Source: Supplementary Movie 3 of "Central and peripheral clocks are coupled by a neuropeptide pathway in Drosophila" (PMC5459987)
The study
The authors ask how the brain clock and the clock in the prothoracic gland together time adult emergence. One part tests whether PDF-expressing clock neurons influence the neurons that make the neuropeptide PTTH and project to that gland.

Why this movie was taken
It is the genetic control for an optogenetic experiment. A dissected brain from a pharate adult (just before emergence), kept in saline, expresses the calcium sensor GCaMP6m in PTTH neurons (ptth-Gal4; green, brighter when calcium rises). It carries the LexAop-ChR2-XXL channelrhodopsin transgene but lacks the pdf-LexA driver needed to express it in PDF neurons. The opening card reads "ptth> gcamp6m > chr2-XXL". Single-panel widefield fluorescence, nominally one image every 2 s, 1202 s in total. Two 1-min pulses of 475 nm light are given: after 300 s (7530 µW cm-2) and after 780 s (14280 µW cm-2). Imaging was paused for the first pulse. The paper measured fluorescence over PTTH cell bodies. No scale is given.

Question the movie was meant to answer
Does GCaMP fluorescence in the PTTH neurons change over time, and does it differ before and after each light pulse?

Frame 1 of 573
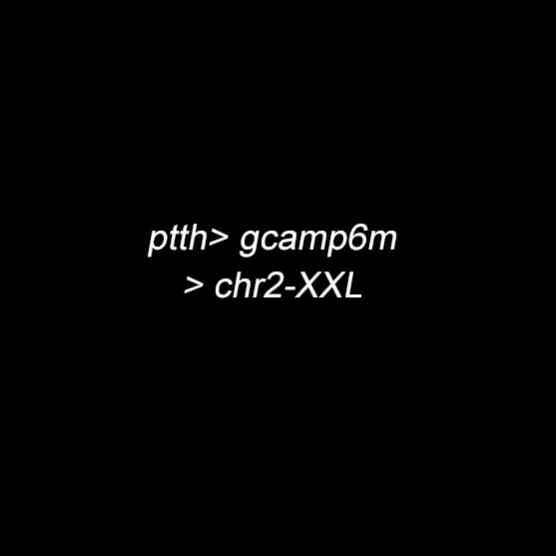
PTTH neurons are a few peptidergic cells on each side of the fly brain, and their axons reach the prothoracic gland. In work on larvae, the PTTH they release activates the receptor Torso on gland cells and drives ecdysone synthesis, so these neurons could carry timing from the brain clock to the gland. The proposed upstream partners are the PDF clock neurons, whose small ventrolateral members send axons into the dorsal brain. Release of PDF, or of the co-transmitter sNPF, could there alter PTTH-neuron activity, probably through slow G-protein signalling.

GCaMP6m in the PTTH neurons reports their cytosolic calcium, which normally rises with electrical activity and helps trigger peptide release. ChR2-XXL would depolarise PDF neurons in blue light, but without pdf-LexA the transgene should stay silent. The two pulses therefore test what light alone does, whether through leaky channel expression, native photoreception such as cryptochrome in clock neurons, heating or bleaching of the sensor. Calcium that is unaffected by the pulses would support attributing a response in the full genotype to PDF-neuron activation.

This frame shows only the genotype card, which names no pdf driver. No cell is visible yet, so the resting calcium of the PTTH neurons is still unknown.

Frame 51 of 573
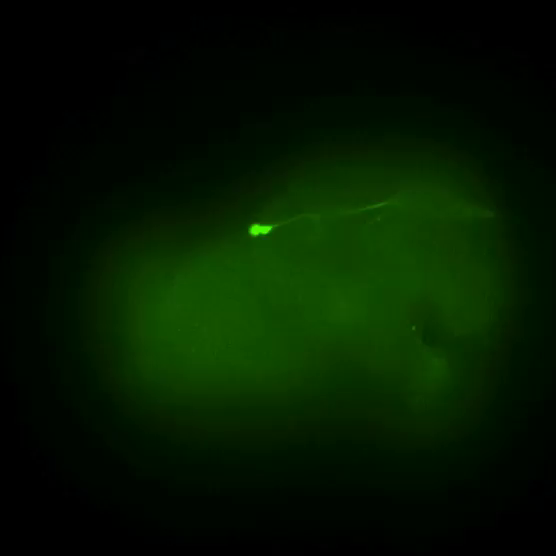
PTTH neurons on one side of the brain come into view at rest in the first image of the recording, about five minutes before the first light pulse. Their GCaMP6m marks a compact, two-lobed group of cell bodies near the brain's edge, probably two adjacent neurons, which matches the two PTTH cells per hemisphere known from larvae. A thin neurite leaves it and runs along the dorsal brain, probably toward the midline. In larvae, PTTH axons cross to the gland on the opposite side (PMC12081506), and the small PDF neurons project dorsally toward the PTTH neurons (PMC8271606), where a clock signal could arrive.

The strong somatic signal need not mean high calcium, because brightness also reflects how much sensor the cells make and how thick they are. The somata reach the display ceiling, which could hide a modest rise but not a large fall. The neurite is far from that ceiling, so it may be the better calcium readout here. With only a title card before this, no change can be judged yet; this frame serves as the start of the pre-pulse reference.

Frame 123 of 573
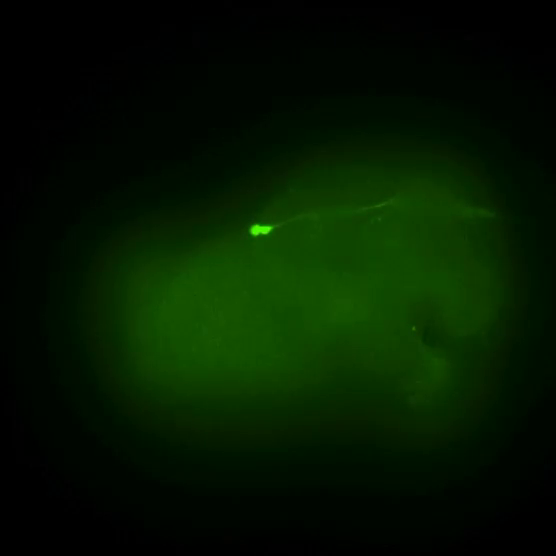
The PTTH neurons probably show spontaneous slow calcium fluctuations in these first three minutes or so, before any pulse. About a minute and a half in, GCaMP6m signal in the neurite falls by roughly 40% and stays low for about a minute, the somata dip by a little under a tenth with it, and both then recover most of the way. The surrounding brain tissue stays level, so a change in the light source or bleaching would not explain the dip. Focus could contribute, but a focus shift should not by itself lower the total signal of the somata. The somata are close to the display ceiling, so their true dip may be larger.

A baseline that varies matters, because later changes must exceed this range before the light can be blamed. Exciting GCaMP takes blue light, which can also open the very light-sensitive ChR2-XXL, yet tissue and cells show no steady decline under it. That fits a channel that is not expressed and a sensor that barely bleaches at imaging intensity, but steady low-level activation from the start would look similar.

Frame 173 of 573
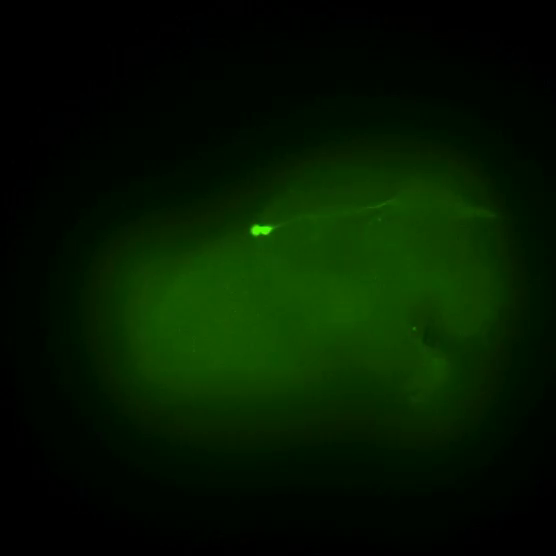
The PTTH neurons complete their resting baseline here, in the last two minutes or so before the first light pulse. GCaMP6m in the somata holds within about 5% of its level. The neurite is more variable: it brightens to a peak about half a minute before the end and then drops by roughly a quarter within a few seconds, while the tissue around it stays level. This is probably more of the same spontaneous calcium fluctuation, although the abruptness of the drop could partly be video compression.

No pulse has been given yet, so these swings are the cells' own or come from inputs that were already active. The somata and tissue have not dimmed since recording began, so the imaging light alone causes no evident bleaching and no sustained loss of calcium signal. The level here is therefore a fair reference for the pulse, provided the somata are compared with their own fluctuations and with the tissue, and with the reservation that their clipped centres hide part of any change.

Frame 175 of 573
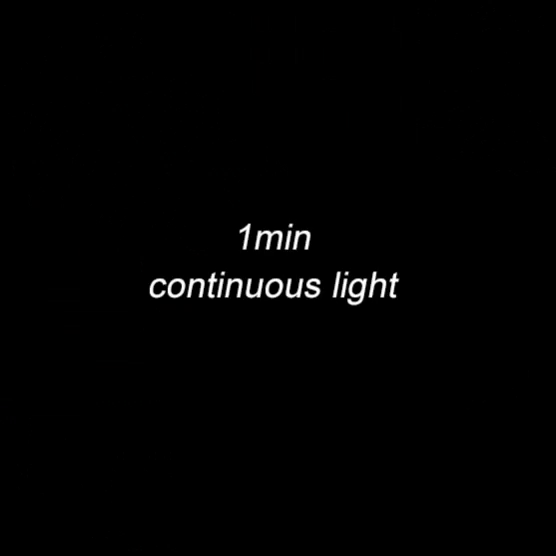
The brain is now receiving its first minute of blue light, the stimulus that would depolarise PDF neurons if they carried ChR2-XXL. Without pdf-LexA they should lack the channel, so this pulse should reach PTTH neurons only through leaky expression, native photoreceptors such as cryptochrome, or heating. It can also change the fluorescence itself, by bleaching the sensor or the tissue. The card replaces the image of the neurons because imaging was paused, so their calcium during the light is unknown.

The direction to watch for is probably down. Drosophila PTTH neurons are reported to express the receptor for sNPF but not the one for PDF, and in flesh-fly larvae sNPF inhibits firing of the PTTH neurons (PMC12081506). A driven clock input should therefore lower GCaMP6m, which clipped somata would still reveal if the fall were large. A fast transient that ended within the minute would be missed, but a slow peptide-driven change should show as a departure from the level just before the card.

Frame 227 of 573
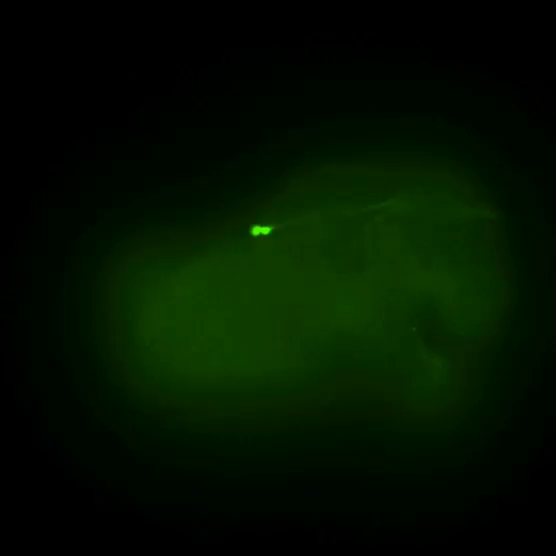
PTTH neurons reappear seconds after the first blue-light pulse with dimmer GCaMP6m. The paired somata have lost about a tenth of their signal and the neurite about half of its contrast. Brain tissue without labelled cells has dimmed by about a fifth at the same moment, so much of the change is probably a direct effect of the light on fluorescence, such as bleaching or reversible darkening. The neurite's loss is larger than the tissue's and could include a fall in calcium, but fine detail is also poorly rendered in the first images after the card.

This moment cannot yet separate a light artefact from a neural response. In the companion brain with pdf-LexA, the PTTH somata also lose only about a tenth to a fifth in the first images after the pulse. ChR2-XXL has an unusually long-lived open state (PMC8909857), so PDF neurons carrying it would probably still be depolarised now and releasing sNPF. What distinguishes a driven input is whether PTTH-neuron signal keeps falling over the following minutes. A brief response during the pause remains possible.

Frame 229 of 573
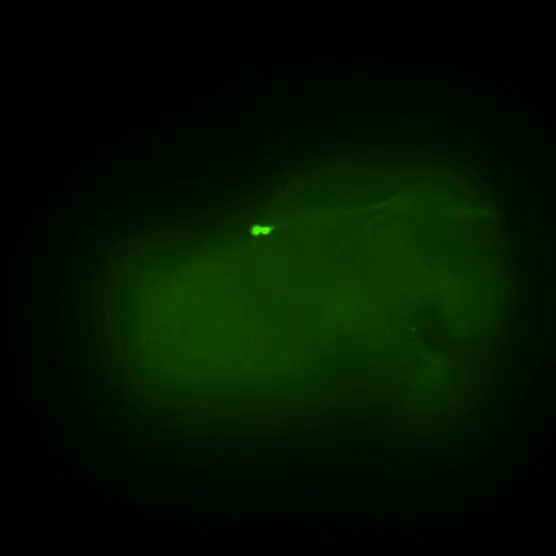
The PTTH neurons do not change clearly over this interval of about 5 s, seconds after the pulse. GCaMP6m in the paired cell bodies stays within about 5% of its reduced post-pulse level, while the tissue around them regains a few percent of its brightness. The neurite looks slightly sharper, but with the tissue brightening and fine detail returning after the card, this need not be a calcium signal travelling along it.

The tissue's quick partial recovery shows that some of the dimming by the pulse is reversible and not permanent bleaching. Five seconds is long enough for GCaMP6m to show a large burst of firing, so the neurons probably had none here, although the near-saturated somata could hide a small one. It is too short to test a slow inhibition by sNPF through G-protein signalling, which would develop over tens of seconds to minutes.

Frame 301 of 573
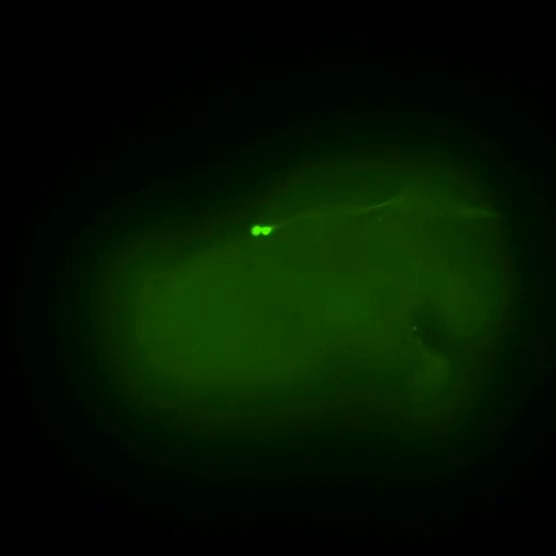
The PTTH neurons regain signal over about three minutes after the first pulse instead of declining. GCaMP6m in the somata rises by roughly a tenth, close to its pre-pulse level, and the neurite regains nearly half of its post-pulse contrast, with a brief rise in both about a minute and a half after the pulse. The tissue brightens too, but by only about 5% over the same time, so part of the neuronal gain is probably calcium returning to or fluctuating around its resting level.

This is the stretch in which a driven clock input should show. In the companion brain carrying pdf-LexA, the PTTH somata had fallen to about half of their pre-pulse signal by the same stage. The lack of such a fall here supports the view that light without the channel does not suppress PTTH neurons for minutes. The continuing fluctuations also suggest that the cells are alive and active, although whether these particular cells would respond to sNPF is not tested, and near-saturation hides part of any somatic rise.

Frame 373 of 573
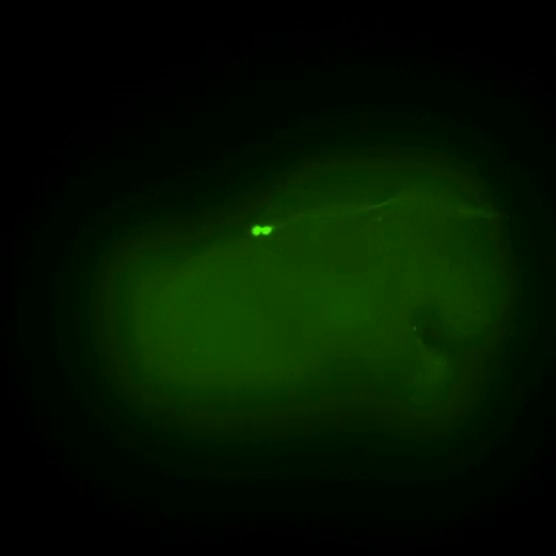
The PTTH neurons continue to fluctuate in the minutes before the second pulse, now about six minutes after the first. GCaMP6m in the somata climbs until about halfway through this interval, reaching its pre-pulse level, and the neurite brightens with it. Both then decline, the somata by about 15% and the neurite by about 40%, before a small rebound at the end. The tissue rises only slightly and smoothly, so the shared rise and fall of cell bodies and neurite probably reflects calcium in these neurons.

The late decline is unlikely to be a delayed effect of the pulse, because it begins after the signal had fully recovered and the neurite swung as widely before any light. In the companion brain with pdf-LexA, somatic signal stays near a third of its pre-pulse level at this stage. The cells here enter the second, nearly twofold brighter pulse from a low point of their own fluctuation, so the comparison around it needs care.

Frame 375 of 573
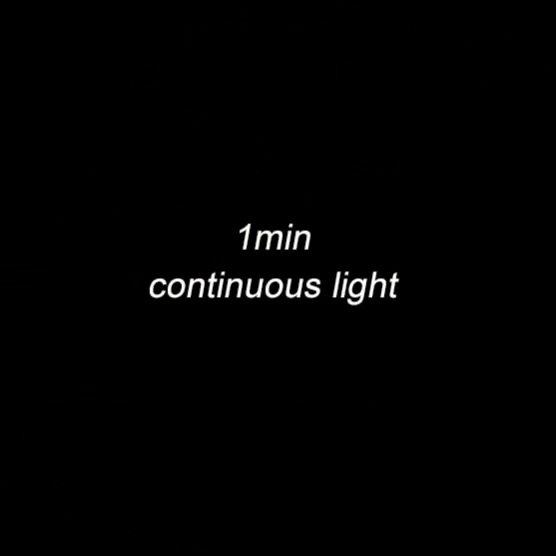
The brain now enters its second minute of blue light, at nearly twice the irradiance of the first. The card again replaces the neurons, so PTTH-neuron calcium during the light is unknown. The last view before it shows both somata with strong GCaMP6m signal, slightly up from a recent low, which is the reference for this pulse.

ChR2-XXL is so light-sensitive that well-expressed channels would probably have been driven hard by the first pulse. The extra light therefore mainly tests weaker routes: leaky transgene expression, heating and cryptochrome. Cryptochrome matters because, in other work, blue light acting partly through it raises firing in large PDF neurons (PMC10235467), so some transmitter release could occur here without any channelrhodopsin.

If such a route released sNPF onto the PTTH neurons, their signal should fall progressively over the following minutes. A step down shared with unlabelled tissue would instead point to bleaching or reversible darkening, as after the first pulse. A brief response during the light would still be missed.

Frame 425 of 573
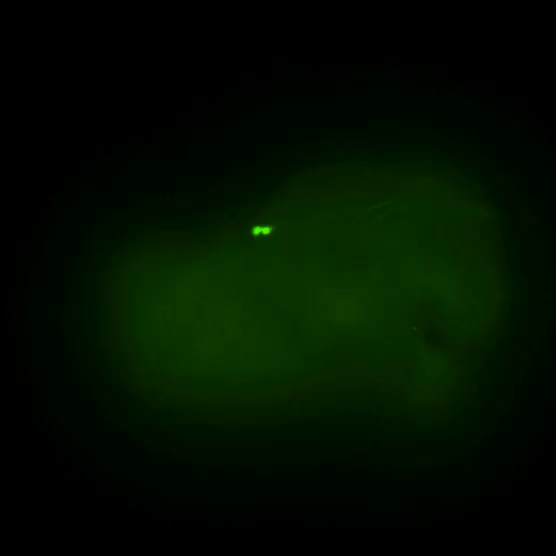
The PTTH neurons reappear seconds after the stronger light pulse with clearly dimmer GCaMP6m. The somata have lost about 15% of their signal, and the neurite has lost well over half of its contrast and remains visible only as a faint stretch far along the dorsal brain. Unlabelled tissue has dimmed by about a quarter at the same moment, a slightly larger step than after the first pulse.

Because tissue without PTTH neurons dims at least as much as the somata, a direct light effect on fluorescence is the likeliest main cause, and the brighter pulse simply causes more of it. Poor rendering of fine detail just after the card adds to the neurite's fading. A fall in calcium could still contribute, since the clipped somata understate their loss and the neurite loses more than the tissue does.

These first images cannot show whether a slow peptide effect follows. Any cryptochrome-driven activity would be best documented in large PDF neurons, which mainly innervate the optic lobes rather than the dorsal brain.

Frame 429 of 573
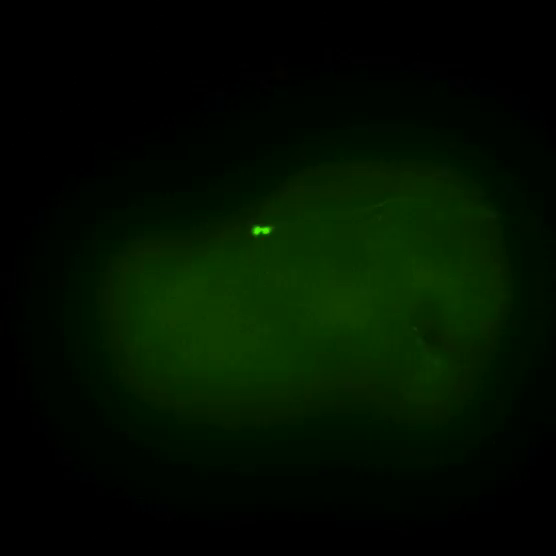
The PTTH neurons show little change over this interval of about 10 s, which directly follows the second pulse. GCaMP6m in both somata stays within a few percent of its reduced level, with the notch between them intact. The far stretch of neurite regains a little contrast while the surrounding tissue also brightens slightly, so this is probably recovery of fluorescence and image detail, and no signal is seen spreading along the neurite.

Each image would catch much of a calcium rise lasting a few seconds, so the neurons probably produced no large burst here, although near-saturation could hide small ones. The interval is too short to test a slow inhibition through sNPF, so it adds only slightly to the evidence about whether light alone influences these cells.

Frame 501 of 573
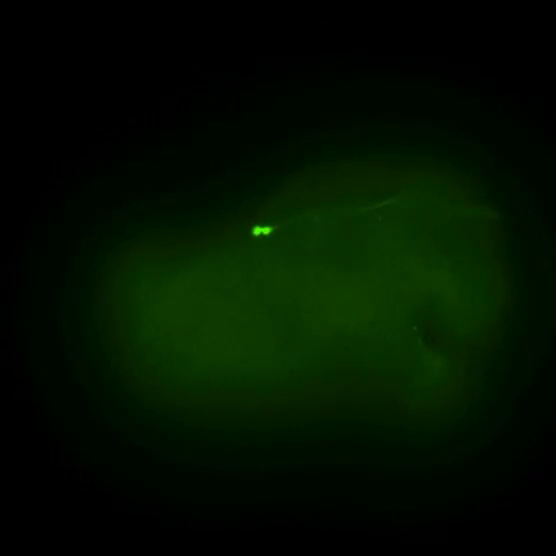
The PTTH neurons sag slightly and then regain signal over the three minutes or so after the stronger pulse, when a delayed peptide response should have appeared. GCaMP6m in the somata drifts down by about a tenth over the first two minutes and then climbs back, to slightly above where it started by the end. The tissue meanwhile brightens slowly by about 5%, so the somatic dip and rise are not simply its recovery from light.

The neurite becomes easier to follow, roughly doubling its contrast during the first minute or so, dipping with the somata and then rising again with them. Part of the early gain is probably recovery of fluorescence and of image detail after the card, but the later joint movement of neurite and somata resembles the spontaneous calcium fluctuation seen before any pulse.

No progressive, lasting fall develops. In the companion brain carrying pdf-LexA, somatic signal had settled below a third of its original level by this time. Light without the channel therefore leaves these neurons with changing calcium, at a level lowered since before the pulse mainly by dimming that the tissue shares.

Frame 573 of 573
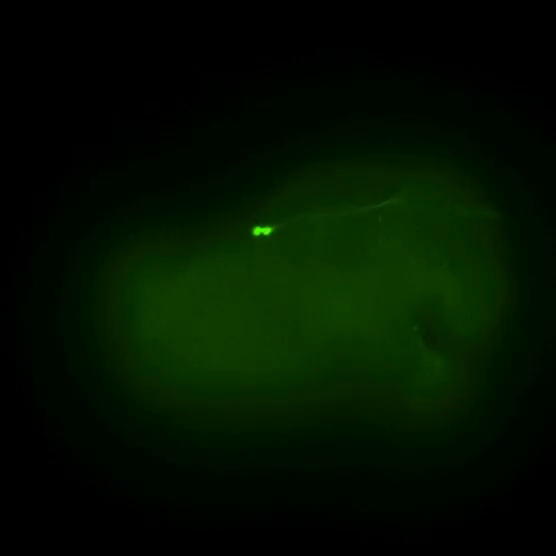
The PTTH neurons finish the recording still active, with their clearest calcium-like fluctuations of the movie. At the start of this interval GCaMP6m in the somata rises by about 15%, mainly in the cell body nearer the neurite, which gains over 20%, and the neurite brightens by about a third with it. The rise lasts roughly three quarters of a minute and then subsides. After a trough the somata and neurite step up again, by about a quarter in the somata within some ten seconds, and they end the movie on another rise. The tissue changes only slowly, and blur cannot explain cell bodies and neurite brightening together, so spontaneous calcium events are the likeliest cause. They stand out more now, perhaps because the dimmer somata are less clipped.

The neurons were therefore not silenced by light at either dose, and six minutes after the stronger pulse their signal peaks within about a tenth to a fifth of the pre-pulse baseline although the tissue remains over a quarter dimmer. In the companion brain with pdf-LexA the fluctuations have gone and the somata are faint by this stage. That contrast supports attributing the suppression there to PDF-neuron activation. PDF-neuron activity was not imaged here, and responses during the pulses remain unknown.

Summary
PTTH neurons link the brain to the prothoracic gland, and PDF clock neurons are a proposed input. GCaMP6m reports PTTH-neuron calcium, and without pdf-LexA the PDF neurons should lack channelrhodopsin, so this brain tests light alone. Times are approximate, because the title and pulse cards take up part of the frame count: imaging runs from frame 51 to 173, 226 to 373 and 424 to 573, at roughly 2.4 s per frame. Two adjacent PTTH somata and their dorsal neurite fluctuated slowly together before any pulse, while the tissue around them stayed level. After each pulse the somata, neurite and unlabelled tissue all reappeared dimmer. The somata lost about 10% and then 15%, and the tissue about 20% and then 25%. The tissue partly recovered each time, and the PTTH signal recovered and kept fluctuating instead of declining. Clear joint rises of somata and neurite occurred before the second pulse (about frame 325) and after it (about frames 503-512 and from 549).

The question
Yes, GCaMP fluorescence changes over time and differs across each pulse, but mostly in a way that unlabelled tissue shares. Compare frame 173 with 227 (step down after the first pulse) and with about 325 (somata back at the pre-pulse level), and frame 373 with 425 (second step down) and with 510 or 573 (largely regained). No sustained suppression follows either pulse. This matters because the companion brain with pdf-LexA shows a fall, not a rise: its somata drop to about half within three minutes of the first pulse, near a third before the second, and below 30% at the end, with fluctuations lost. Its tissue dims by a similar amount to that seen here, so the steps are a light effect and the progressive fall is not. The comparison supports PDF-neuron activation lowering PTTH-neuron calcium. It rests on one brain of each kind, responses during the pulses were not visible, and clipped somata understate changes, so a modest light effect cannot be excluded.

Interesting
First, somata and neurite rise and fall together over tens of seconds before and after both pulses, independently of the tissue, and one of the later rises is mainly in the soma nearer the neurite. These are probably spontaneous calcium events, like the oscillations reported for PTTH neurons in another movie of this paper. Moderate confidence. Unsaturated raw traces of each soma, with a calcium-insensitive fluorophore in the same cells, would test this and whether the two neurons fire independently.

Second, the tissue is level under imaging light, steps down across each pulse and then brightens slowly. Permanent bleaching alone does not recover, so part of the step is probably reversible darkening of native fluorophores. High confidence in the steps, low in the cause. Pulses given to unlabelled brains, with longer recovery, would show how much returns and allow the PTTH signal to be corrected.

Third, only one pair of somata is visible, yet another neurite segment lies near the far side of the brain, and its signal does not reliably follow these somata as the near neurite does. It may therefore belong to an out-of-focus opposite pair, though a distal branch with its own calcium, or a different focal depth, is possible. Low confidence. Confocal stacks with single-cell labelling would show which, and whether pharate adults keep the larval crossing pattern.

